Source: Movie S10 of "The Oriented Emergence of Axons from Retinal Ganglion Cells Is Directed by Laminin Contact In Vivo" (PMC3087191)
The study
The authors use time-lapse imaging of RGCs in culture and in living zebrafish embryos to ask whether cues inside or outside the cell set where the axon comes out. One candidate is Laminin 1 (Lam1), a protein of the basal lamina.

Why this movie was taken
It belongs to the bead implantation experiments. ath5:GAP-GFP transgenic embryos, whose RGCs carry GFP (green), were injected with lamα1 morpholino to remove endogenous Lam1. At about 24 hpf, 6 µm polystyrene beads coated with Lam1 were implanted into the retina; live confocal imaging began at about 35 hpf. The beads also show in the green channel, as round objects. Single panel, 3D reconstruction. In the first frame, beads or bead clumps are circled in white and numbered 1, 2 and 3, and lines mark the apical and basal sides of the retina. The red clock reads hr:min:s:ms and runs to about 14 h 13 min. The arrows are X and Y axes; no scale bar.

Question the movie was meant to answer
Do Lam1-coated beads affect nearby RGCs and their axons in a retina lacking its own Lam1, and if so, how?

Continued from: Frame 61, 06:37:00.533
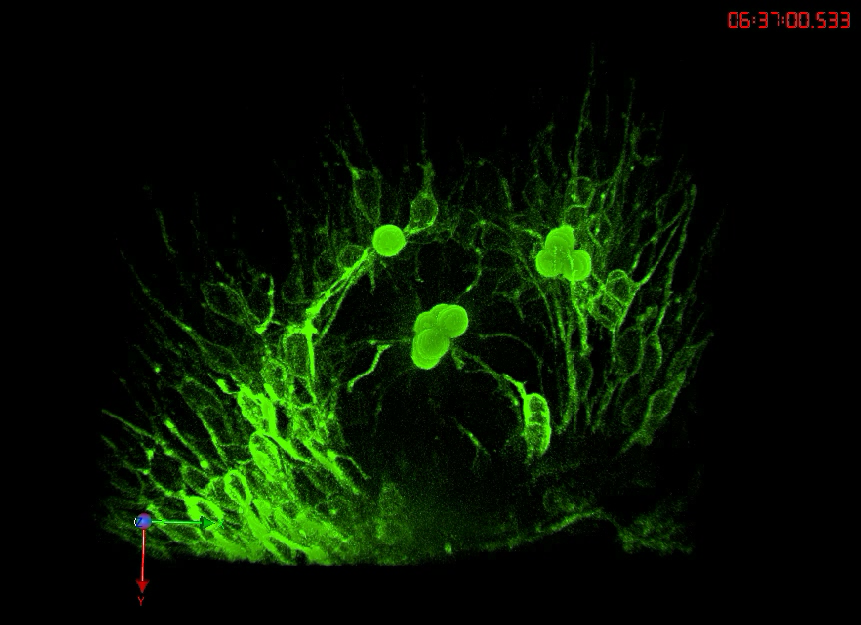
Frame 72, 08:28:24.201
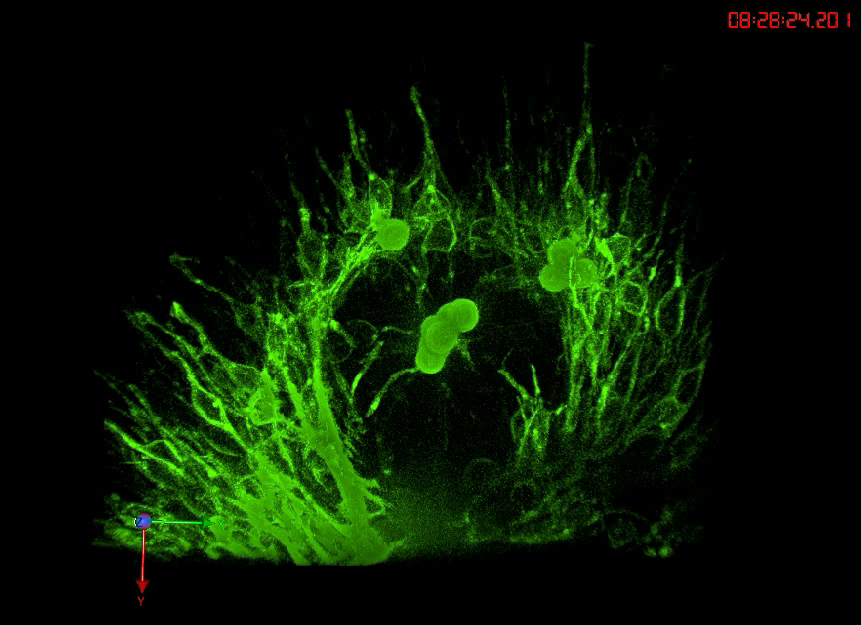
The neurite bundle at bead 1 now continues into a thick tract running basally. Its bright shaft lengthened away from the bead and by about 7 h 38 min met the bright basal tissue; by 8 h 28 min it was broad and fringed with fine, filopodium-like projections. Axons probably grow along one another here, with Lam1 anchoring the apical end, but the visible advance is away from the bead, so a simple picture of tips drawn to Lam1 no longer suffices. Tissue drifting into the imaged volume could contribute.

At clump 2, two separate neurites are visible on the bundle's side from about 6 h 57 min. One stays joined to the clump's basal edge, its brighter end pointing basally, while the other, linked by a faint strand at first, stops short from about 7 h 28 min. On the far side, the process from the spindle-shaped cell's position detached at about the same time and is now a blunt stump well short of the beads, with apically pointing branches beside it; a small spur of membrane remains on the clump. That link had lasted about 1.5 h, so proximity to Lam1 still does not guarantee lasting adhesion.

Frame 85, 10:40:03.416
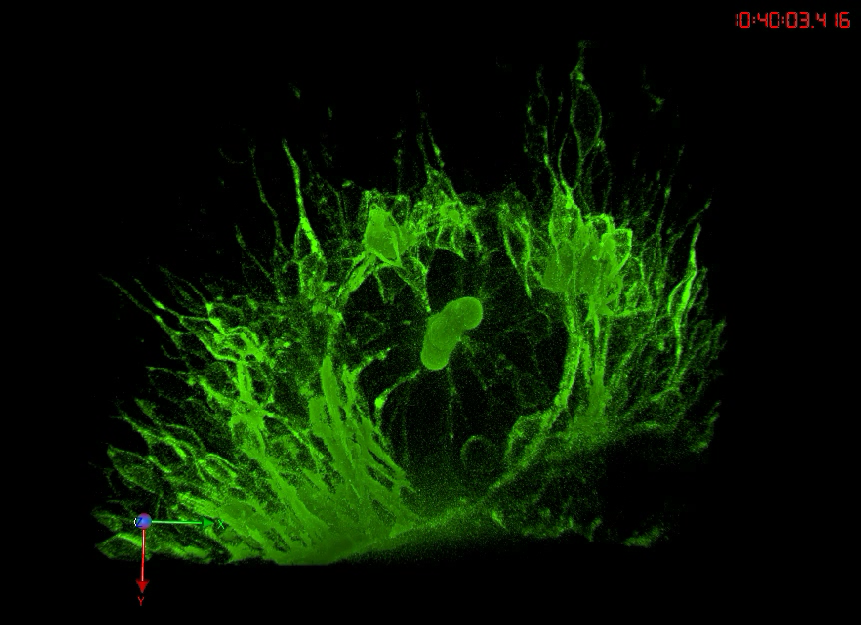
The RGCs are now assembling their neurites into two curved tracts, one past bead 1 and one past clump 3. Near bead 1 the single shaft became a broad, combed array of parallel fascicles by about 9 h 39 min. Near clump 3, separate strands gathered into a smooth shaft that extended basally and by 10 h 40 min swept toward the other tract. Such convergence is probably axons growing along one another toward the optic nerve head. Because apical processes fan outward from this arc, its inner edge is probably the basal surface, so I gave Lam1 anchoring too much weight last time: the tracts may be following a normal basal route.

Membrane now wraps bead 1 and clump 3 so closely that their outlines are obscured. Bead 1 has stayed within about 6 µm, one bead diameter, of where it began, so both signs suggest that cells hold it, although the stretch joining it to its tract has just dimmed. Clump 2 stays mostly bare, yet keeps its slender basal neurite and, from about 9 h 39 min, appears to meet another descending from cells beside bead 1; by 10 h 40 min several finer strands point at it from its basal side. Exploratory contact with Lam1 may thus continue away from the tracts, though from this single angle strands could pass above or below the beads.

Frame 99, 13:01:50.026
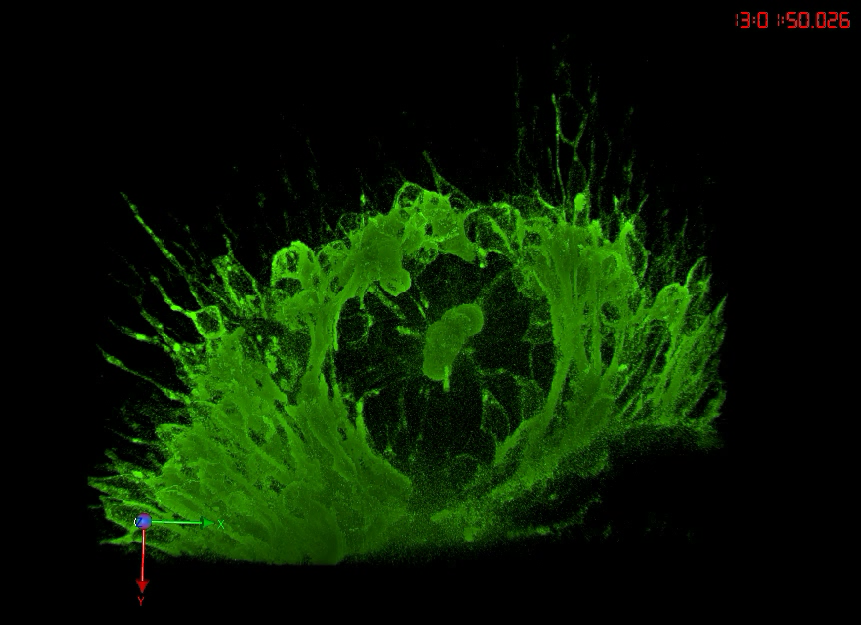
The RGCs are maturing into a nearly continuous layer feeding a shared axon tract. The dim stretch joining bead 1's cells to their tract, which I read as weakening contact, filled in by about 11 h, narrowed near 11 h 50 min, then became a broad shaft. It now collects from both the cells around bead 1 and a neighbouring group. Alongside it, separate cells and fascicles merge into a dense, aligned sheet, probably through axon fasciculation, newly differentiated RGCs and accumulating GAP-GFP.

That neighbouring group carried a long apical process until about 12 h 11 min; by 13 h a rounded soma stands there without one. This fits the apical withdrawal of normal RGC differentiation, now proceeding despite the morpholino.

Clump 2 gains no tract, and its contacts replace one another. A bright process from the cells between bead 1 and clump 3 touched its apical end from about 11 h 30 min but had drawn back by about 12 h 41 min; by 12 h 51 min a fainter strand from clump 3's side reaches that end instead. The curved basal neurite has shortened, while a bright stub remains at the basal edge and a thin arc approaches it from the clump 3 side. Individual neurites seem to hold this Lam1 only transiently.

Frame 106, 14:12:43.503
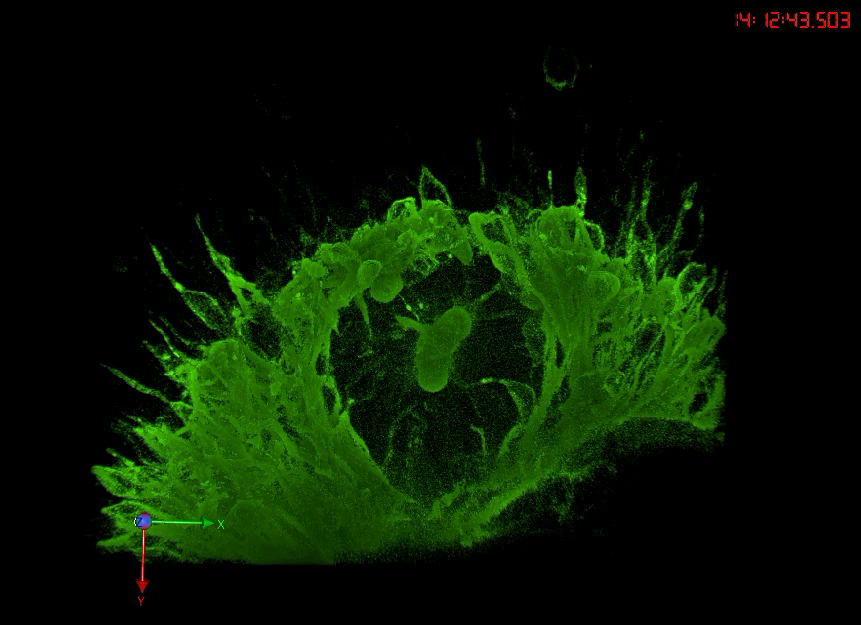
The retina is consolidating its RGC layer while neurites keep testing Lam1 at clump 2. The stub at the clump's basal edge is lost by about 13 h 50 min. From about 13 h 30 min a short, thick process meets the flank facing bead 1 and still does at the end, though no link back to a cell is visible. The faint apical strand still approaches the clump, and the thin arc from the clump 3 side, which met its basal edge near 13 h 20 min, now ends close to it.

Around bead 1, separate somata merge into a denser layer, and the broad tract persists, probably through axon fasciculation. Outside it, one spindle-shaped cell's apical process draws basally while its neighbour's brightens and extends, so RGC maturation is staggered. Far apically, above clump 3, a round membrane outline appears as the slender processes beneath it fade, probably an ath5-expressing progenitor rounding at the apical surface to divide, though no division is seen.

Lam1 beads thus appear to permit adhesion, holding some neurites for hours. Without uncoated beads or an axon marker, this movie alone cannot prove that Lam1 set axon emergence.

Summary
Newborn RGCs stretch between the apical and basal surfaces, and ath5:GAP-GFP outlines their membranes. At 0 h few cells were labelled, and one RGC already had branched processes near bead 1 and clump 2. Between about 1.5 and 2 h a bipolar neighbour lost most of its basal process. It rounded into a bristling form by 5 h 26 min, then elongated again by 6 h 37 min.

Meanwhile a neurite bundle settled at bead 1. The rotation at 3 h 14 min supported this association and, less securely, a thin curved neurite ending on clump 2; the spindle-shaped cell crossing clump 2 proved to be overlap, its tip about 8 µm away. The bundle thickened, and from about 7.5 h joined a basal tract. By 10 h 40 min tracts passed both bead 1 and clump 3, probably as axons growing along one another. Contacts at clump 2 came and went, some lasting hours.

By 14 h 13 min GFP covered about four times more of the field, and RGCs formed a nearly continuous layer. Many kept apicobasal order, and at least one appeared to withdraw its apical process, despite the morpholino.

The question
Partly. RGC neurites associate closely with Lam1 beads, some for hours. The best case is bead 1: branched processes nearby at 0 h, a bundle reaching its basal side in the rotated views at 3 h 14 min, and a thick shaft ending there at 6 h 37 min. The bead stayed within about one diameter of its start until cells covered it at about 10 h. The paper's companion movie (S11) supplies the missing control: a BSA-coated bead drifted up to about 12 bead diameters with few cells around it for 15 h, whereas a Lam1 bead moved less than two and became enclosed by RGCs. Together these fit Lam1 holding RGCs and their neurites, and possibly promoting axons, where they touch it. Clump 2 shows repeated but mostly transient contact, still apparent at 14 h 13 min, and some nearby tips miss it. After 3 h 14 min the view never turns again, so later contacts are untested in depth.

The movie does not show that Lam1 attracts neurites from a distance or sets axon emergence. It has no axon marker or uncoated beads of its own, and the later tracts could follow normal basal routes.

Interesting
1. Polarity may be reversible. The neighbour lost its basal process, then its bipolar form, then partly regained it (1.5 to 6.6 h). Basal attachment may stabilise shape without fixing polarity; centrosomes of lamα1-depleted RGCs are also known to move for longer than normal (PMC4823885). Moderate confidence in the sequence, low in the cause. Test: cut single basal processes by laser while imaging a centrosome marker, with and without Lam1.

2. Clump 2 ends in a cell-poor space inside the RGC arc (6 h 37 min, 14 h 13 min), although the first-frame lines place it within the retina. It may lie at or beyond the basal surface, so its contacts may not be truly ectopic. In S11 a second bead at the basal boundary of the Lam1 retina gathered no visible cells over about 14 h, so position may decide whether a bead is used. Moderate confidence. Test: label basal lamina, lens and all membranes.

3. Neurites at clump 2 replace one another. One let go near 2 h 44 min as another took hold; a later link lasted about 1.5 h. Yet the tracts past bead 1 and clump 3 persist. Neighbouring axons may be needed to turn Lam1 contact into a lasting tract, or these beads simply lie on the normal route. Low confidence. Test: transplant single labelled RGCs into ath5-mutant retinas, which lack RGCs, beside Lam1 or uncoated beads.

